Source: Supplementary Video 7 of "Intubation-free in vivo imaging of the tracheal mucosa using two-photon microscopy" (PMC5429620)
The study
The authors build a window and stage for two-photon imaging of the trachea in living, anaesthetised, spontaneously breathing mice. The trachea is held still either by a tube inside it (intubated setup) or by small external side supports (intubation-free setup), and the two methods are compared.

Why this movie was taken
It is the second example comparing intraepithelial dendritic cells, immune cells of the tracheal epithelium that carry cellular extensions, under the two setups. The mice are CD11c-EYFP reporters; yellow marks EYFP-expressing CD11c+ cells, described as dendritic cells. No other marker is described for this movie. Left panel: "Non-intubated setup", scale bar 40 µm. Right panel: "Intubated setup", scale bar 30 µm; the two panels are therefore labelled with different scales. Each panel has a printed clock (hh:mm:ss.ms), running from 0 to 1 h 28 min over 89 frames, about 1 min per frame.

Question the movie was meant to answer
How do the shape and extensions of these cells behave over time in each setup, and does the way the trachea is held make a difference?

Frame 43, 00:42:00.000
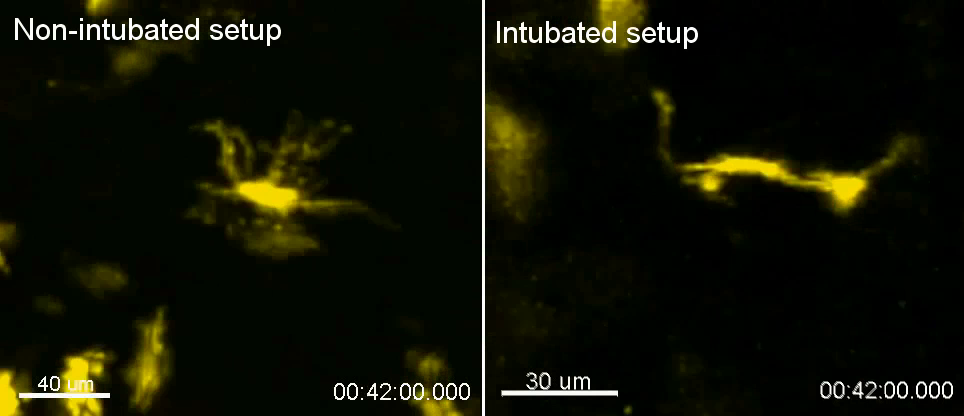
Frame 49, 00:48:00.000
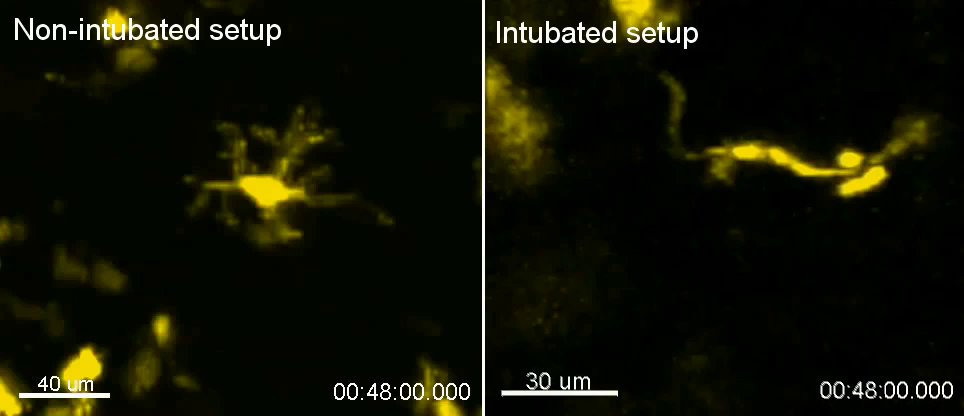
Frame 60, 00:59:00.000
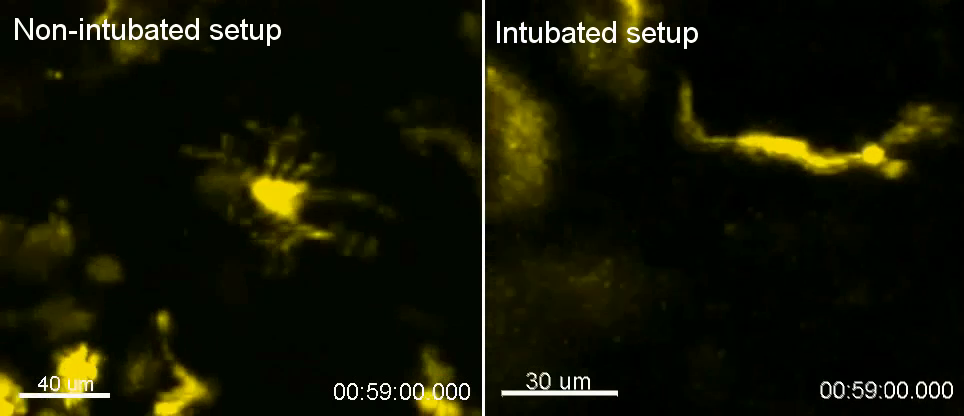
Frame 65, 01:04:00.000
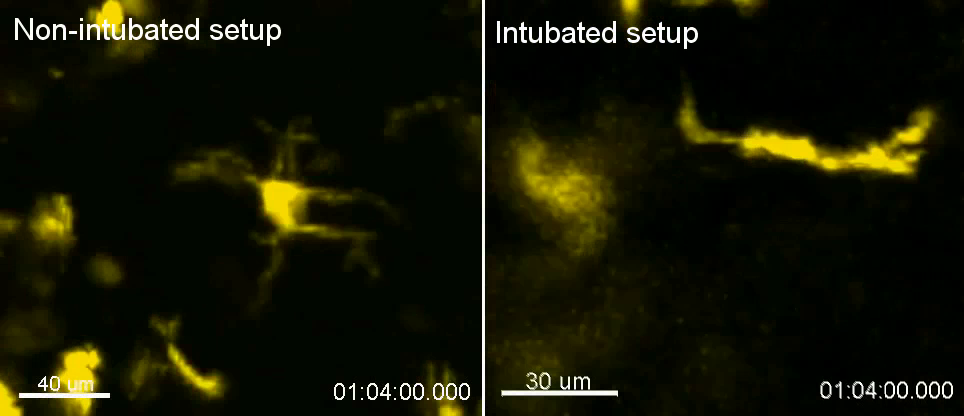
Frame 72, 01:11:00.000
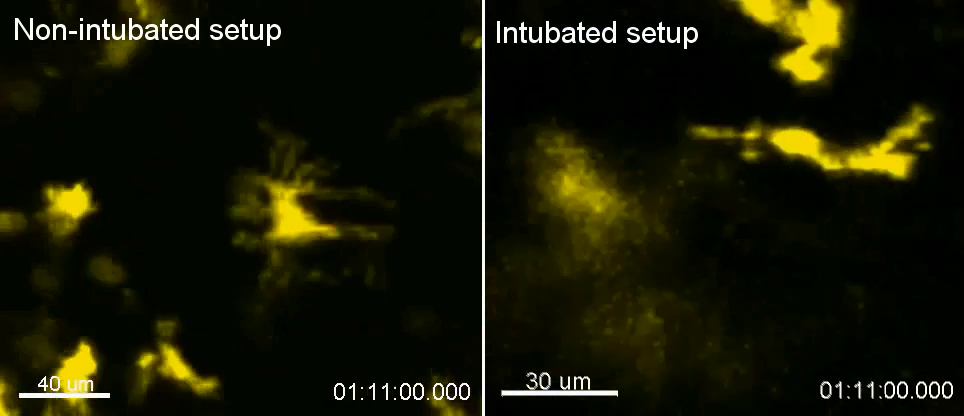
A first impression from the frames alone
Two round knobs at the far end swell and shrink in turn, then melt back into branches. In the frames, a rod and a knob appear side by side at 48-49. The rod rounds up by 51, and both are small round bodies at 53. The upper is larger at 58-61 while the lower dims. At 63-68 the upper flattens and the lower branch thickens into a bright bar. The opposite changes in the two partners are harder to explain by whole-cell focus than parallel dimming would be. The inference is a pressure- or tension-driven instability, with cytoplasm shunted between two chambers, like pearling or a reversible large bleb. A pinching-off cytoplasmic fragment is another possibility, but the later re-merging argues against completed shedding.

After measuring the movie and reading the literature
Retracting immune-cell branches ball up, then spread again
In one immune cell of the mouse windpipe, imaged with the intubated setup, branches at one end drew into a lump that resolved into two small round knobs and then merged back into branches; the measurements do not show one knob filling while the other empties.

First, what could not be tested and what failed. The claim of exchange between two knobs needs an unsaturated three-dimensional volume of each; the movie gives one clipped projection. The tests that could be run do not support it. One event in one cell was counted.

What is seen: the cell begins branched, with a fork at its right end. Its lower arm shortens over half an hour, and at frames 30-31 a compact bright lump stands at the fork. The lump grows from about 15 to 90 um2 by frame 47, then resolves into a rod below the thin shaft and a knob above. The rod shortens to a ball by 52-53; two balls 6-8 um apart persist until about 59, and by 64-68 they have joined a bright bar with branches. No splice or repeated frame explains it.

The knobs do not demonstrably swell and shrink in turn. The lower falls from 43 to 12 um2 between 49 and 53 with no gain in the upper; the upper reaches 25-29 um2 only at 58-61, as the lower fades. Summed signal drops 39%. Raw correlation is weakly negative and not significant by either method (r = -0.34 to -0.44). After removing the trend it is positive, significant by one method (+0.64) but not by fixed circles (+0.20, +0.33), so neither exchange nor shared focus is established. Display clipping and a width of perhaps three or four recorded pixels (inference) limit any finer reading.

The simplest account is that retracting branches ball up and later spread. The left end also forms a passing lump, and the intubated cell of Video 6 collapses to a lobed clump and re-extends an arm. Against this, the lump becomes larger than the visible stub, so material must arrive from elsewhere or from depth. A matching pair was seen in none of the two other movies examined closely. With one cell per panel, a link to intubation is untested, and so are cause and mechanism.

The source paper already reports pulling back and rounding and cites this movie; its figure shows only 0 and 90 minutes. Minute-scale branch retraction in tracheal dendritic cells is known, myosin-driven retraction is known in culture, and flow into blebs is known in germ cells. What remains is a passing two-knob stage in one cell: real, but of low interest.

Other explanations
1. Pressure- or tension-driven shunting between two chambers (about 6%). For: two round bodies on a thin shaft; negative raw trend (r -0.34 to -0.44); late opposite change at 57-61. Against: none of these correlations is significant, the sign is not negative after detrending in any of three measures, and the summed signal falls 39%. 3D volumes untestable.
2. Transfer to the distal branch instead (about 5%). For: that branch brightens 8.7 to 39.9 over 46-56 and runs opposite to the lower knob, r = -0.65 to -0.77 (p = 0.016, 0.002). Against: detrended r = +0.09 and -0.23, not significant; two slow trends or tilt would do the same.
3. Depth or tilt alone (about 13%). For: projected view, about 8 um lateral movement, brightening blur at left, upper knob follows body frame to frame (r = +0.75). Against: rod-to-ball-to-bar change while the shaft stays sharp; lower knob does not follow the body (r = +0.18, p = 0.57).
4. Large reversible blebs (about 7%). For: round and reversible. Against: lasts over 10 min and arises from an existing branch region.
5. Shed fragment or separate small cell (about 4%). For: constriction. Against: signal between knobs stays above background, later merger.
6. Splice or duplicated frames: none at 48-68.

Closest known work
Nearest: PMC5429620 (source, opened): same movie, same retraction and rounding in intubated mice. Left as new: only that in 1 cell the gathered material passes through two separate round bodies for about 10 min and spreads again.
PMC4366375 (opened): living CD11c-EYFP mouse trachea, dendrites extend and retract over minutes; explant, no knobs in the passages read.
PMC7265309 (opened): dendritic cells in gels and channels retract competing protrusions through RhoA/myosin and fragment when this fails; a candidate mechanism, different setting, no paired knobs in the passages read.
PMC6391022 (opened): blebs of zebrafish germ cells filled by flow from retracting regions at constant cell volume; the proposed physics, but that budget is not shown here.
PMC7053491 (opened): airway IE-DCs in fungal inflammation, phagocytic-cap-like contacts; no knobs in the passages read.
Not opened: PMC7018976 (beaded nanotube model), PMC7410236 and PMC6513965 (anaesthetics and microglial processes).

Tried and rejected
Anticorrelation raw, body-normalised, differenced, detrended, in several windows and by two photometry methods: no support for exchange; the apparent significant positive detrended correlation from the watershed also failed with fixed circles. Transfer to the distal branch: trend only. Left lump feeding right lump over 36-47: left area falls 85 to 0 while right rises 52 to 90, but the cell drifts upward out of the fixed left box, so this is not interpretable. Watershed separates upper knob from shaft poorly at 55 and from 60. First detector run counted cell bodies; repeated with body hits removed by distance, which also misclassifies some knob frames as body. Same cell in Video 5: rejected, shapes differ. Searches for bulbous endings in microglia or dendritic cells gave no direct match in the openings seen.

